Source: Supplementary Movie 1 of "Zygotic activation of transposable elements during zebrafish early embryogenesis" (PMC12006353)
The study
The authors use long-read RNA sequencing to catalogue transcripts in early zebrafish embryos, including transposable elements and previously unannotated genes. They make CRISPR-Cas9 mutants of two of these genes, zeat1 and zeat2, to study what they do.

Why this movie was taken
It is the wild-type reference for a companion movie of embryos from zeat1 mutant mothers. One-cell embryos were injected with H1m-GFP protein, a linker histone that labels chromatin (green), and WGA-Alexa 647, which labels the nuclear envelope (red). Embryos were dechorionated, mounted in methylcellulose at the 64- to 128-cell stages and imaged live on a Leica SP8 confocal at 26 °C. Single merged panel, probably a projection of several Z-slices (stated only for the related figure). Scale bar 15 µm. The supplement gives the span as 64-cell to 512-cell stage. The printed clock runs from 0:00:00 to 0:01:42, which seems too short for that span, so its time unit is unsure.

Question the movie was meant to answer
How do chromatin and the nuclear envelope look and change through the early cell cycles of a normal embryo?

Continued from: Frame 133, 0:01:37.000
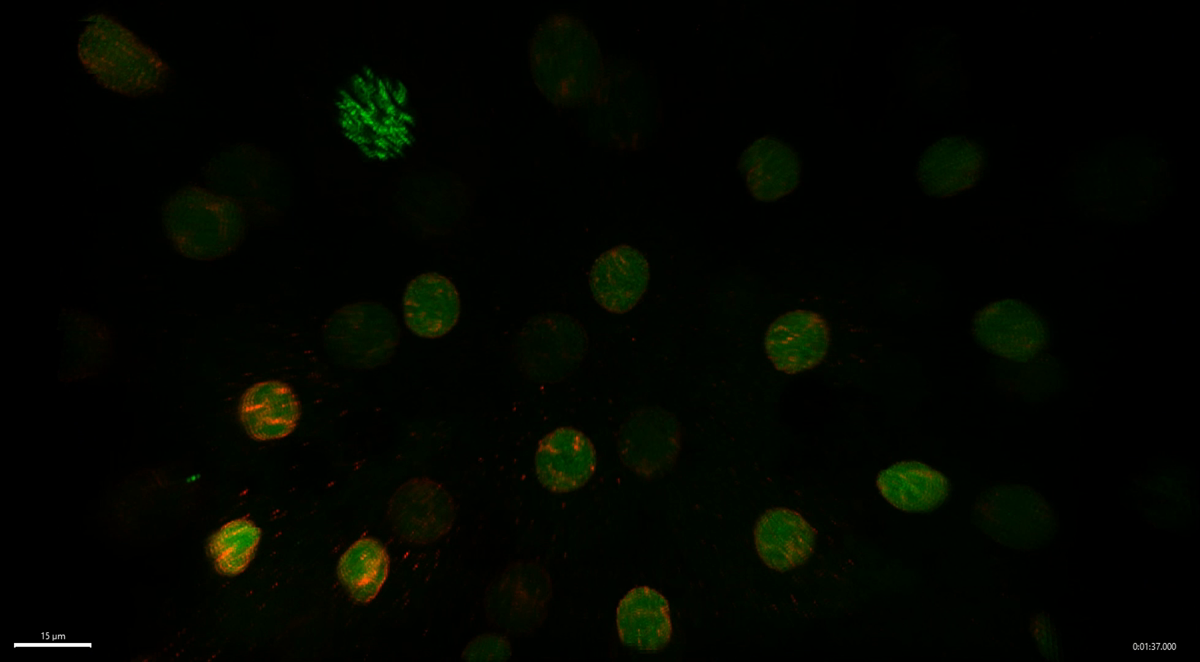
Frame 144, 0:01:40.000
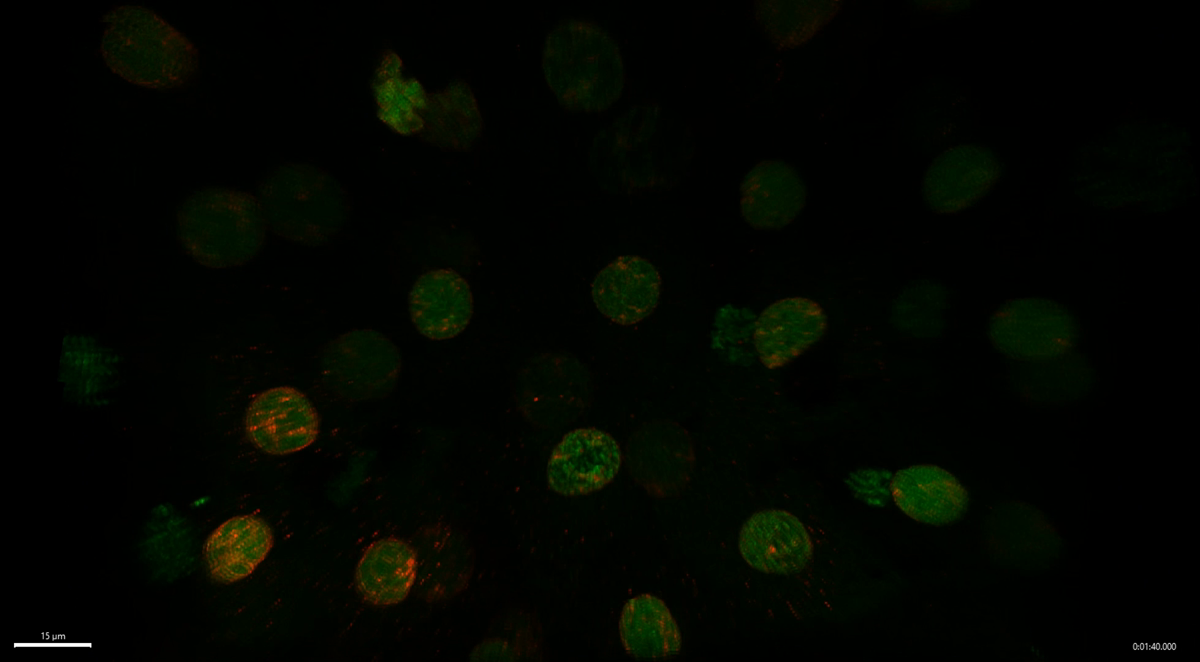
The late upper-left cell has finished mitosis just as the lower central nucleus begins its next one, so synchrony has loosened further. The late cell's chromosomes stayed scattered for about one clock unit, then within another became a compact anaphase group with some WGA, beside a dimmer group. One unit later, the compact group is a lobed, WGA-edged body and its neighbour looks smoother, about 11 µm away. They are probably sisters on a spindle tilted through the depth.

In the lower central nucleus, H1m-GFP has turned granular around a darker centre and the thick WGA bars have thinned to traces, as expected in prophase. Its parent showed the same hollow prophase eleven units ago, compared with eight-unit cycles early on, so the cycle has clearly lengthened. In zebrafish, longer S phases and gap phases appear in cycles 10 and 11 (PMC8228447), so this lineage may be nearing that change.

At the left edge, a dim WGA-bearing nucleus has become condensed chromatin without clear WGA. Three other dim, rod-textured groups appear, probably mitotic cells in another layer. Most remaining nuclei are still in interphase, several swollen (one from about 12 to 14 µm), with thinner WGA strands.

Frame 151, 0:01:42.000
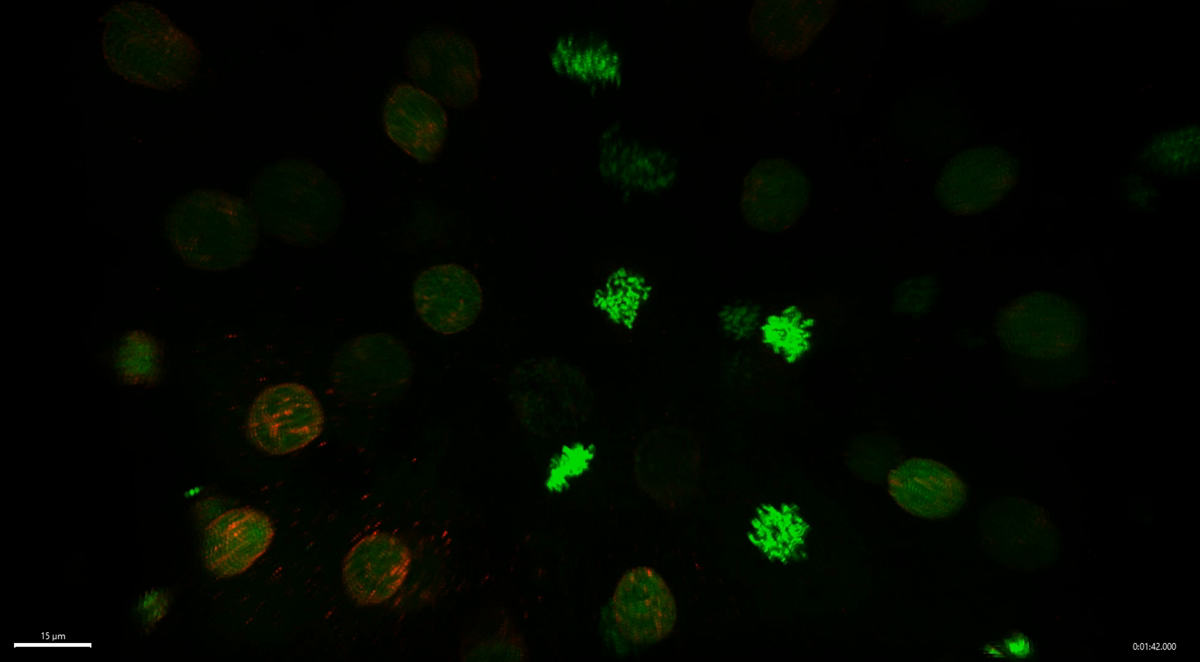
The blastomeres are entering another mitosis in roughly the order they left the last one. The lower central nucleus and its sister to the right, leaders last time, condensed first: both lost their WGA rims within one clock unit. One is now a narrow plate about 10 µm long; the other is an open rosette, probably a plate seen face-on. Two sisters near the upper edge lost their envelopes in that same unit and have formed plates. The central sister pair became granular while still rimmed, then showed discrete rods without WGA one unit later. Three pairs thus entered together, which suggests that sisters inherit a common mitotic-entry clock, although sisters are also neighbours and could share a local wave. Envelope breakdown came about 11 units after the previous one in the lower and upper pairs and 12 in the central pair, so cycles are lengthening in several lineages.

The late upper-left cell's lobed chromatin became pointed, then a smooth WGA-rimmed oval, strengthening its identification as a new daughter nucleus. The dim left-edge group also compacted and regained WGA as it softened, so deeper cells are leaving mitosis.

WGA puncta vanished around the condensing lower right-hand chromosomes but persist around the lower-left interphase nuclei, again favouring local cell-cycle control. Those nuclei also retain internal WGA bars.

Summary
These blastomeres cycle rapidly on maternal supplies, dismantling and rebuilding every nucleus at each division. At 0:00:00 to 0:01:02, three large interphase nuclei show diffuse H1m-GFP and WGA-marked rims. Chromatin condenses by 0:01:04, and rods without a clear rim follow at 0:01:05. Further mitoses peak near 0:01:13, 0:01:21 and 0:01:31–0:01:34, and a fifth begins by 0:01:41. Each time, WGA returns to still-separate chromosomes, lobed karyomeres form and fuse, and the nucleus swells while its H1m-GFP dims. Spindle forces separate the sisters, and growing asters probably carry them further apart after envelopes form. The early cycles are nearly synchronous, but later ones are staggered: at 0:01:37 one nucleus is in prometaphase while most others have rebuilt theirs. Envelope breakdown recurs about every 8 units at first, then 9–11, then 11–12 in the first lineages to re-enter, so cycles lengthen. Known early cycles of about 16 minutes (PMC4351100) suggest roughly two minutes per unit. The opening jump of 62 units looks like one sampling step and is not a true interval.

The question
The movie answers clearly for nuclear form and partly for timing. Normal chromatin alternates between diffuse interphase and compact rods (0:01:04–0:01:05). Envelope WGA disappears at mitosis and returns on individual chromosomes or small groups late in segregation (0:01:23). It then outlines fusing karyomeres (0:01:33–0:01:34), which become single, smooth-outlined nuclei within about one to two units. In the companion movie of embryos from zeat1 mutant mothers, interphase nuclei instead stay lobed clusters (outline solidity about 0.82–0.90, against about 0.97 here). Normal chromosomes separate without obvious lasting bridges; only brief fragments lag, at 0:01:14 and 0:01:22. Absolute durations remain unknown because the clock unit is unsure. Four completed divisions in view slightly exceed the three expected from 64 to 512 cells, so exact staging is also uncertain. Depth limits the tracking of sisters, and the perspective view stretches puncta and chromosomes away from its centre, so their slant is not evidence of flow. One embryo of each kind cannot show normal variation or how zeat1 acts.

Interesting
First, envelope strands cross nuclei long after their outlines smooth, sometimes until mitosis. Karyomere partitions may outlast outer fusion, or infoldings may replace them. I am confident of the strands' persistence, less of their origin. Following a lamin or inner-membrane marker in thin optical sections, with electron microscopy, would distinguish these.

Second, WGA puncta disappear around mitotic chromosomes while persisting around interphase neighbours (0:01:31, 0:01:42). Nucleoporin stores may disperse under local mitotic kinase activity; fly annulate lamellae do disassemble in mitosis (PMC4967450). I am fairly confident that control is local, but not of the puncta's identity. Tagged nucleoporins and vesicle markers, with Cdk1 inhibition, would test this.

Third, three sister pairs enter mitosis together as wider synchrony loosens and cycles lengthen (0:01:41–0:01:42), while one cell's lag grows from about two to six units in a single cycle. Sisters may inherit similar cytoplasm, cell size or kinase state, or simply lie in the same local wave. I am confident of the timing and fairly confident of kinship, but not of the cause. Whole-embryo lineage tracking with membrane labels and a Cdk1 sensor could separate ancestry, size and position.

